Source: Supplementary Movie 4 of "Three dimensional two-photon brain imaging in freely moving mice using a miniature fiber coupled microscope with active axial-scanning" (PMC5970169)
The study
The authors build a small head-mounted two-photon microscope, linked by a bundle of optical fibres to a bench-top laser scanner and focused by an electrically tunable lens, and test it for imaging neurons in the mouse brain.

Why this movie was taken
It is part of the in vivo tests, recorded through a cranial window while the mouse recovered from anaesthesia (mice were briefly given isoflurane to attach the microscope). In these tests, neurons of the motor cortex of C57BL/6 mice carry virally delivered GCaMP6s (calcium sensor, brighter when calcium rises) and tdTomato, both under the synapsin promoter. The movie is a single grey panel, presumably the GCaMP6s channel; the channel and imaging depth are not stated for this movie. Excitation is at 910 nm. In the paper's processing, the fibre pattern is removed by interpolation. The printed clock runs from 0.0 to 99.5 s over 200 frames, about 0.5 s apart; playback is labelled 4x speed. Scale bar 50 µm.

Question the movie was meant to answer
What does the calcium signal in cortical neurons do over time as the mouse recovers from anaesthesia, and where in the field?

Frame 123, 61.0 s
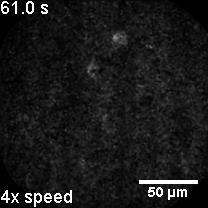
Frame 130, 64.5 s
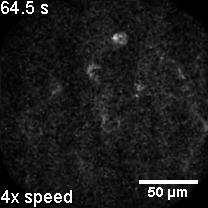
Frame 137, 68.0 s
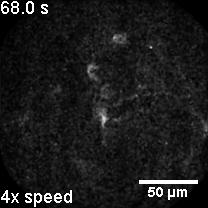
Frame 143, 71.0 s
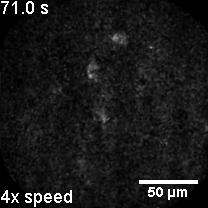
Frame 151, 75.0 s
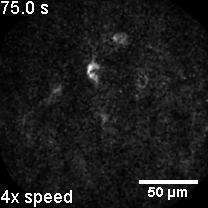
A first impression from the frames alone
A long dendrite-like process begins to light about 2 s before several somata rise. Seen: short segments of this process and a bright point at the field edge show by 62.5 s, before the brightest neuron leaves its plateau at 64.0 s. By 65.0 s the process is lit along more than 50 µm and other elements are bright. It mostly fades by 67.0 s. Known: dendrites can make regenerative calcium events driven by synaptic input, and these can be partly separate from somatic firing. Inference: input may reach dendrites or axons here before it recruits local cell bodies, which would give this near-synchronous moment an order. The process's own soma is not in view and may have fired first. A small focus shift could reveal several thin structures together.

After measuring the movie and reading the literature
Thin nerve process flashes before its neighbours
As a mouse wakes from anaesthesia, one branching neuronal process at the edge of view brightens about 1.5 to 2 seconds before nearby cells do, but this clearly happened at only one of seven moments of activity, so it does not show that the process recruits its neighbours.

The tests that would decide the cause cannot be run: there is no red channel, the parent soma is not in view, and frames come every 0.5 s. What can be counted speaks against a rule: the process clearly leads at 1 of 7 moments when other elements switch on, or 2 of 7 using its two strongest segments, with one of those weak.

What is seen is real. A thin process, about 76 µm long in this plane, runs along the right side to a bright branching point cut by the field edge. At 62.5 s the edge point is 6.5 SD and the middle segment 3 SD above their quiet level, while both main somata and the nearby patch are flat. The same mask at 806 other places never reaches half this step. The image does not shift, the brightest soma keeps its width, and smoothing between frames is too short to create a lead of three to four frames. Not all of it leads: two of the six segments cross threshold only at frame 130, with the somata.

I first thought the process flashed twice, the second time together with the others. The edge point and middle segment do sag between frames 127 and 129. But I picked those two after seeing the traces; the other four segments show no significant sag, and all six together give p = 0.13. Timing of the main rise also depends on method. Measured from the sag, the process is slightly later than the patch; measured from the quiet baseline, the edge point is earlier, with a wide interval. Two flashes or one growing flash is therefore open.

The simplest explanation, which is inference, is one neuron lying mostly outside the plane or field that became active a little before several others. The branching point may be its soma or a main branch. Sparse cells switching on at staggered times need no recruitment. In cortex with parent somata in view, almost all tuft events were also seen in the soma, so an isolated dendritic event is less likely, but it is untested here. A weak early rise before the brightest neuron's 39 s event keeps the recruitment reading alive; at 45.5 s and before the ring soma's large event there is no such lead.

The source paper reports only a gradual build-up. Fig. 7 shows other recordings. Supplementary Fig. 2, which belongs to this one, could not be opened. The nearest published result is neuropil leading somata by about 2 s in striatal cholinergic cells, averaged over 44 pairs. What remains new is a single example in cortex during waking.

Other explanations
1) Input reaches dendrites or axons first and then recruits local cell bodies (first reader's reading): about 10%. For: real lead; weak early rise at frame 75; from baseline the edge point's half-rise is 3 frames ahead of the patch, though with an interval of 125.7-130.0. Against: only 1 of 7 epochs (2 of 7 at most), no lead at 45.5 s or before soma B's large event. Connection and cause untested.

2) Local dendritic event without its own soma firing: about 12%. For: first rise is small. Against: edge point and middle segment rise together. Untestable, parent soma not in view.

3) Focus shift showing thin structures: about 5%. Against: no lateral shift, steady soma A width, other elements flat. The decisive test, the tdTomato signal, cannot be run.

4) Noise, scan or smoothing artefact: about 3%. Against: spatial and temporal nulls, short smoothing.

Axon or dendrite is undecided under every reading.

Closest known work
Nearest: PMC6338468 (opened): striatal cholinergic interneurons in freely moving mice; neuropil GCaMP6s begins to rise about 2 s before somatic events. Same: process signal precedes soma signal by about 2 s with GCaMP6s. Differs: diffuse neuropil averaged over 44 soma-annulus pairs in microendoscopy, against one resolved cortical process. Left as new: only one example, in mouse motor cortex during waking from isoflurane.

PMC6974354 (opened): GCaMP6s in layer 5 V1; almost all tuft events also seen in the soma, about 40% of somatic events fade towards the tuft. Same sensor; differs in having identified parent somata, awake V1.

PMC4830828 (opened): isoflurane raises local synchrony, reversed at 0.5%; no onset order of processes in the passages read.

PMC4492006 (opened): rat superficial pyramidal firing during waking from isoflurane; somatic ROIs.

PMC13333928 (opened): isoflurane burst-suppression ensembles, early synchronous recruitment in bursts; cortex-wide single neurons, not processes.

PMC6664352 (abstract only): review of reading calcium signals in soma, axon and dendrite.

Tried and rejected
Rejected: drift, soma-width change, smoothing and chance noise as the cause of the lead. Withdrawn from my first draft: that the process clearly made two transients and was not first in the second. The dip is p=0.13 when all six segments are summed, and the main-rise order changes with the baseline used. Not decided: spread along the process, because the top segments are noise-limited. Fits of exponential kernels gave many small spikes and were not used. Could not be run: tdTomato control, parent soma, faster frames, Supplementary Fig. 2.

